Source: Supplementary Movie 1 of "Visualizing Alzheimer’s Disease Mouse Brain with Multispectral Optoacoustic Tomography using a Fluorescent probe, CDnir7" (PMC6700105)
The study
The authors inject CDnir7, a near-infrared dye first developed to target macrophages in inflamed tissue, into the tail vein of 13- to 15-month-old female triple-transgenic Alzheimer's model mice and C57/BL6 controls. They image the head in vivo by multispectral optoacoustic tomography (MSOT): laser pulses at several wavelengths make absorbers emit ultrasound, and the dye is separated by its spectrum from oxy- and deoxy-haemoglobin.

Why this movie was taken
It is the time trace of CDnir7 after injection of a 500 µM solution. It is a single panel, apparently one cross-sectional slice of the head. Grey is the anatomical image (probably the co-registered ultrasound); the pseudo-colour overlay is the CDnir7 signal, with no colour bar, apparently running from blue (low) through pink to yellow (high). The printed clock runs from 0 to 68 min over 35 frames, about 2 min apart. No scale bar is shown. The file does not say whether the animal is an Alzheimer's or a control mouse, nor whether 0 min precedes injection.

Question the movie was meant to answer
Where in the head is the CDnir7 signal found, and does its distribution or intensity change over about an hour?

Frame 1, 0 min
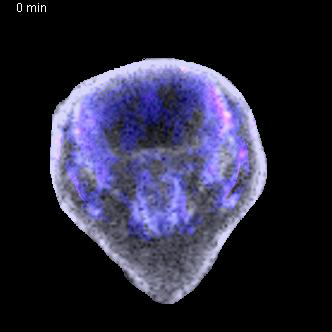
The system is the living head of a mouse, cut in cross-section: the brain lies within the skull, with jaw muscles at its flanks and the throat and mouth tissues below. The large dark area is probably the brain, and the bright arc beneath it the skull base. Blood carries CDnir7 from the tail vein to all of these tissues, but they receive it differently. Vessels in muscle and skin are relatively leaky, whereas brain endothelium, sealed by tight junctions, admits only molecules that can cross it. In Alzheimer's models, microglia and astrocytes become activated around amyloid plaques, so a macrophage-targeted dye that crosses might be retained there. The hour of imaging tests whether signal builds up, persists or washes out.

At 0 min, signal assigned to CDnir7 is already present but mostly low. It is patchy in the upper and central brain and weak or absent near the skull base, while the strongest spots lie outside the brain, along one flank and near the surface, probably in vessels or muscle. If injection has occurred, this is mainly circulating dye; if not, it is a baseline of imperfectly separated haemoglobin or skin pigment. One slice cannot distinguish dye in brain vessels from dye bound to glia.

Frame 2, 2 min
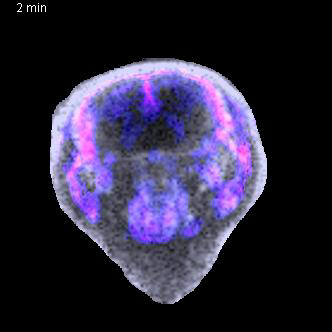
The blood is now delivering CDnir7 to the head, and the well-perfused tissues outside the brain fill first. Within two minutes signal rises sharply along both flanks, probably in the temporalis and other jaw muscles with their vessels, in a thin layer over the top of the brain, and in the tongue or throat tissue. A mouse's blood circulates in seconds, so this speed fits vascular filling plus early leakage, and is probably too fast for macrophage uptake to dominate.

Within the brain, a streak appears in the midline, dipping from the dorsal surface. It probably marks the superior sagittal sinus and vessels between the hemispheres. The rest of the brain does not brighten, and its lower lateral parts lose their faint signal, as expected if the blood-brain barrier holds most dye in vessels, though weaker light at depth could contribute. The 0 min frame now looks more like a baseline or the very start of dye arrival, so its diffuse brain signal was probably largely imperfect unmixing.

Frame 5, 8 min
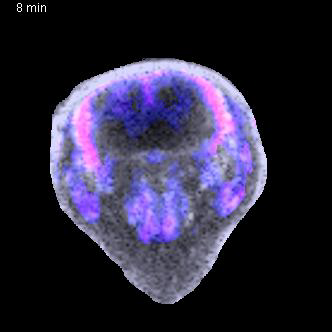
The first filling of the blood is over, and some tissues now hold CDnir7 while others lose it. The midline streak, probably the sagittal sinus and interhemispheric vessels, weakens mainly between 2 and 4 min and then stays nearly level to 8 min, while a small spot beside the tongue or throat, perhaps a vessel, fades to almost nothing. A quick drop followed by a plateau fits the injected dye mixing and redistributing out of the plasma, with slower clearance, probably by the liver, still to come.

The bands beside the skull, probably temporalis muscle, stay strong, become more even and gain slightly, so their signal is not simply tracking the blood; leaked or cell-bound dye is likely. The outer jaw tissues weaken, and the tongue or throat signal narrows to two paired columns, so retention differs between tissues.

In the upper brain, weak signal becomes more continuous across the midline as the streak fades. This could be slow entry of dye across the endothelium, but it is faint and near the unmixing background. Below it, two faint prongs shorten and the deepest brain stays nearly empty, through exclusion, weak light at depth, or both.

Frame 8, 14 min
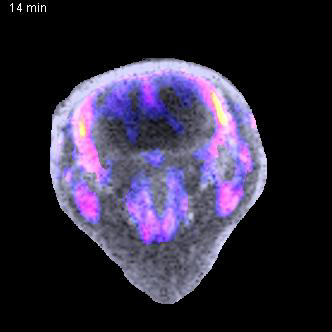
The muscles outside the brain are now accumulating CDnir7 rather than just holding it. Signal climbs steadily from 8 to 14 min: the probable temporalis bands develop intense cores on both sides, the lower jaw muscles brighten markedly, and the base of the paired tongue or throat columns strengthens. A rise over minutes, long after the first filling, fits dye leaking through muscle capillaries and binding to cells or proteins; resident macrophages may contribute, but this movie cannot identify the cells.

The earlier weakening of the outer jaw and midline streak was not the start of lasting washout, since both recover, so a simple fall in plasma dye does not explain them.

The brain shows no matching general gain. Its diffuse signal retreats, especially on one side of the upper brain, leaving the midline and two faint prongs reaching deeper. These could be vessels or ventricles with choroid plexus, whose capillaries are leaky, though weak signal here may still reflect unmixing.

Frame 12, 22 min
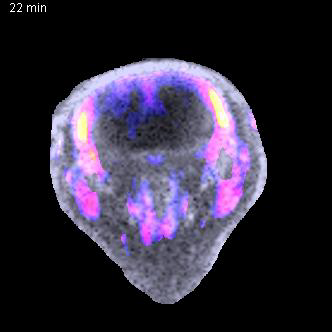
The jaw muscles keep taking up CDnir7 while deeper tissues mostly lose signal, so dye is being concentrated where capillaries are permeable and something retains it. The strong cores in the probable temporalis bands enlarge steadily on both sides from 14 to 22 min. On one flank the lower jaw muscle brightens and joins the band above, around a signal-free patch that may be bone. Continued gain after 20 min favours leakage plus binding over blood content alone.

The tongue or throat columns thin toward the skull base while their lower ends stay strong, suggesting washout beside retention. A small streak below them appears by 18 min and persists, perhaps a vessel or lymphatic.

The brain still shows no general accumulation, and one upper side empties further. One deep prong vanishes almost completely within two minutes while the other persists, which weakens my paired-ventricle suggestion. Dye-filled outer muscle could also absorb light and dim deeper signal.

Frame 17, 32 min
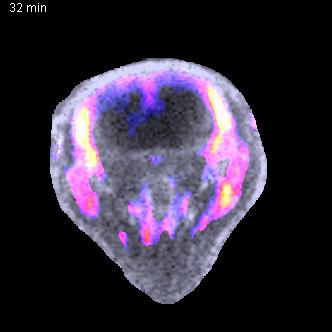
The jaw muscles are still taking up CDnir7 half an hour into the trace, so the blood probably still supplies dye and the tissue keeps trapping it. The temporalis cores lengthen down both flanks. In the lower jaw muscle of one flank, probably masseter, a new core appears by 24 min and intensifies, and by 26 min its lower edge has joined a formerly separate spot. Its counterpart gains less, so perfusion, leakage or illumination probably differs between sides. The signal-free patch shrinks, which weakens my bone suggestion: it may be slow-filling tissue, though spillover from bright neighbours could also narrow it.

The throat or tongue columns keep thinning toward the skull base, while one lower end concentrates signal and the other weakens.

The brain's dorsal margin and midline now gain clearly: the strongly labelled area of the margin grows by about half from 22 to 32 min. The band could be dura, whose vessels are fenestrated [PMC10829400], the sinus, or the outer cerebral cortex just beneath. Cortex matters because a review reports that this study saw specific CDnir7 retention in the cortex of Alzheimer's mice, with the dye inside astrocytes and microglia or macrophages [PMC8566397]; this slice cannot separate these layers. The surviving deep prong fluctuates without spreading, and the deeper interior shows no accumulation.

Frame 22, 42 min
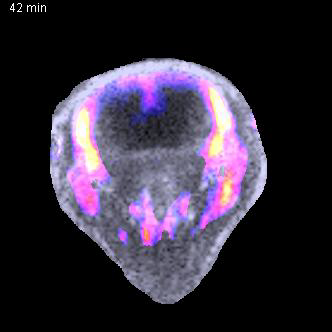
Uptake is becoming uneven within and between the jaw muscles. In the temporalis the lower cores are still gaining CDnir7, while the upper cores no longer expand, either because supply and loss balance there or because the display saturates and hides further gain. On one flank the lower core widens from 34 min and has all but merged with the core above by 42 min. The lower jaw muscles seem near balance: the probable masseter core only lengthens and shortens around a similar level. The signal-free patches stay small or shrink, consistent with dye slowly spreading into less perfused tissue, though spillover remains possible.

The throat or tongue columns lose their last faint extension toward the skull base but keep their lower ends, so local retention outlasts the washout. The small midline spot at the skull base drops out between 32 and 34 min and afterwards only flickers faintly, probably because a fading dye pool has fallen below the display threshold.

In the brain, the deep prong retreats to a faint remnant and diffuse signal on one upper side recedes, while the midline and dorsal margin persist. Dye bound to plaque-associated glia would be expected to stay or build up, so the prong more likely reflects vascular dye or imperfect unmixing. The deep interior still shows no detectable accumulation; the margin could include outer cortex as well as dura.

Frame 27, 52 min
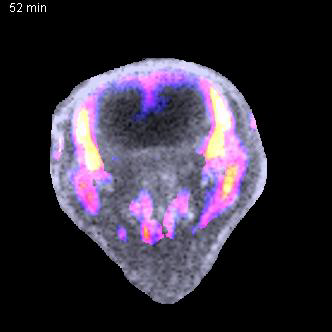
The lower temporalis keeps accumulating CDnir7 50 minutes into the trace while its upper cores hold level. On one flank the lower core fills out from 46 min and becomes continuous with the core above; on the other side the lower core widens more modestly. The lower jaw muscles redistribute dye rather than gain it overall. The stronger masseter core extends toward the temporalis and the signal-free patch beside it nearly closes, while the opposite muscle gains a second small core even as its outer edge loses signal. Dye is therefore being retained in particular parts of a muscle while it drains from others, probably reflecting local differences in perfusion and binding.

The upper parts of the throat or tongue columns now fill in and thicken without reaching back toward the skull base, and their lower ends hold signal. A spot at the surface of one flank, probably skin or ear base, also starts to gain from 46 min. Slow-filling tissues are thus still taking up dye.

In the brain, diffuse signal on one upper side recedes almost to the surface, while the midline and dorsal margin stay labelled. The deep prong loses its lowest part, and a shallow stub joined to the midline fluctuates. Without steady growth or spread, it gives no clear evidence of dye accumulating in glia.

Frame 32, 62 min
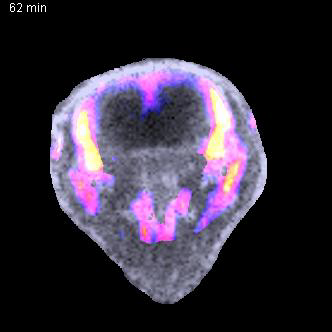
The jaw muscles are parting ways about an hour into the trace: in the temporalis, supply of CDnir7 and its loss now look roughly balanced, while the masseter with the stronger core has begun to lose dye. The temporalis cores stop growing on both flanks, although display saturation could hide small changes. The masseter core thins, the lower edge of the muscle weakens and a small signal-free gap opens beside it, which fits slow drainage of loosely held dye while bound dye stays.

In the throat or tongue, an isolated spot beside the columns fades until barely detectable, probably a vessel or other small dye pool emptying. The columns' lower ends meanwhile join across the midline and their upper parts strengthen, so this tissue still gains dye. The surface spot on one flank, probably skin or ear base, also keeps brightening.

In the brain, the deep prong shrinks from 58 min and is nearly gone by 62 min. The midline strengthens overall despite a brief dip, while the dorsal margin eases slightly, mainly on one side. Loss of the prong favours vascular dye or unmixing error there over dye bound to plaque-associated glia. The persistent midline and margin could be sinus, dura or outer cortex, and weak light at depth limits any conclusion about the interior.

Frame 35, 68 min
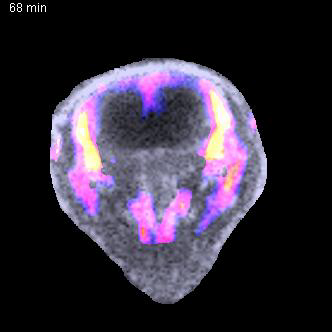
The lower jaw muscles are now losing CDnir7 faster than they gain it, whereas the throat or tongue tissue still holds or gains dye. The stronger masseter core dims and shrinks by about a fifth from 62 to 68 min, and the small cores in the opposite muscle fade into their surroundings. Falling plasma supply with drainage through veins or lymphatics would explain this. The temporalis stays intense, though its upper cores narrow slightly on both flanks, which may be the first sign of loss there.

In the throat or tongue, the columns fill out, a small signal-free gap in one closes and a faint core in the other enlarges, while the isolated spot beside them disappears. Retention therefore remains tissue-specific.

The brain's midline and dorsal signal barely changes, and the deep interior shows no accumulation. Over the hour, most of the detectable dye lies outside the brain, but the dorsal and midline signal may include outer cortex as well as sinus and dura. Low-level binding to glia is not excluded either, because deep light is weak and the animal's genotype is unknown.

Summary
Blood carries CDnir7 to every tissue of the head, but capillary permeability, binding and drainage decide where it stays. At 0 min the assigned signal is low and diffuse, probably mostly baseline or imperfect unmixing. By 2 min signal rises along both flanks, dorsally and in the tongue or throat, consistent with vascular filling and early leakage. The jaw muscles then accumulate dye: intense temporalis cores appear at 10 to 12 min, the upper ones level off by about 32 min and the lower ones by about 54 min. Such slow gain fits leakage plus retention, though the retaining cells are unknown. The stronger masseter stops gaining at about 45 min and loses signal from about 48 to 68 min, while the temporalis stays intense, possibly saturating the display. The tongue or throat tissue loses signal near the skull base but its columns gain dye to the end. In the brain, diffuse interior signal recedes; the dorsal margin strengthens until about 32 min and then eases, while the midline stays strong. Detectable dye thus remains mainly at the brain's borders, possibly including outer cortex, or outside it.

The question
The movie answers it partly. It shows clearly that distribution and intensity change: weak diffuse signal at 0 min becomes lateral bands by 2 to 8 min, intense temporalis cores by 14 min, and a mainly extracranial pattern at 52 and 68 min. Brain-related signal concentrates along the dorsal margin and midline, with no visible accumulation in the deep interior. That pattern does not prove the barrier excludes dye, because light weakens with depth, wavelength-dependent attenuation corrupts spectra in deep tissue [PMC4931322], and the overlay may hide low values. A review reports that this study found specific CDnir7 retention in the cerebral cortex of Alzheimer's mice [PMC8566397]; the dorsal band lies where outer cortex, dura and sinus overlap at this resolution. Without a colour bar the changes are not quantitative. With genotype unknown, this movie alone cannot show Alzheimer's-specific retention. The study's 3D reconstructions of one control and one Alzheimer's head show signal in tissues outside the brain in both, so extracranial labelling is not specific to disease; their cut planes differ too much for a measured comparison.

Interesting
First, the dorsal and midline signal strengthens from 8 to about 32 min and the midline then stays strong to 68 min, while deeper brain signal recedes. Glia in outer cortex, or macrophages in dura, could be retaining dye; sinus blood or scalp could also produce it. I am fairly sure of the change, unsure of the source. Checking CDnir7 fluorescence in dural whole mounts stained for CD206, and in cortical sections stained for GFAP and Iba1, would test this.

Second, the temporalis holds most of its signal while the masseter dims from about 48 min. Local perfusion, binding or macrophage density may differ; illumination could also contribute. Confidence is moderate. Perfused muscle sections stained for vessels and macrophages, with plasma dye curves, would separate these.

Third, a small midline spot at the skull base appears by 2 min, peaks at about 14 min, fades, and drops out between 32 and 34 min apart from faint flickers. It might be a vessel, marrow or the pituitary, which has permeable capillaries, transiently holding dye. The sudden loss is probably a slow decline crossing the display threshold. Confidence is low, since overlying absorption could dim it. Higher-resolution imaging with a vascular tracer and ex vivo sections would test this.

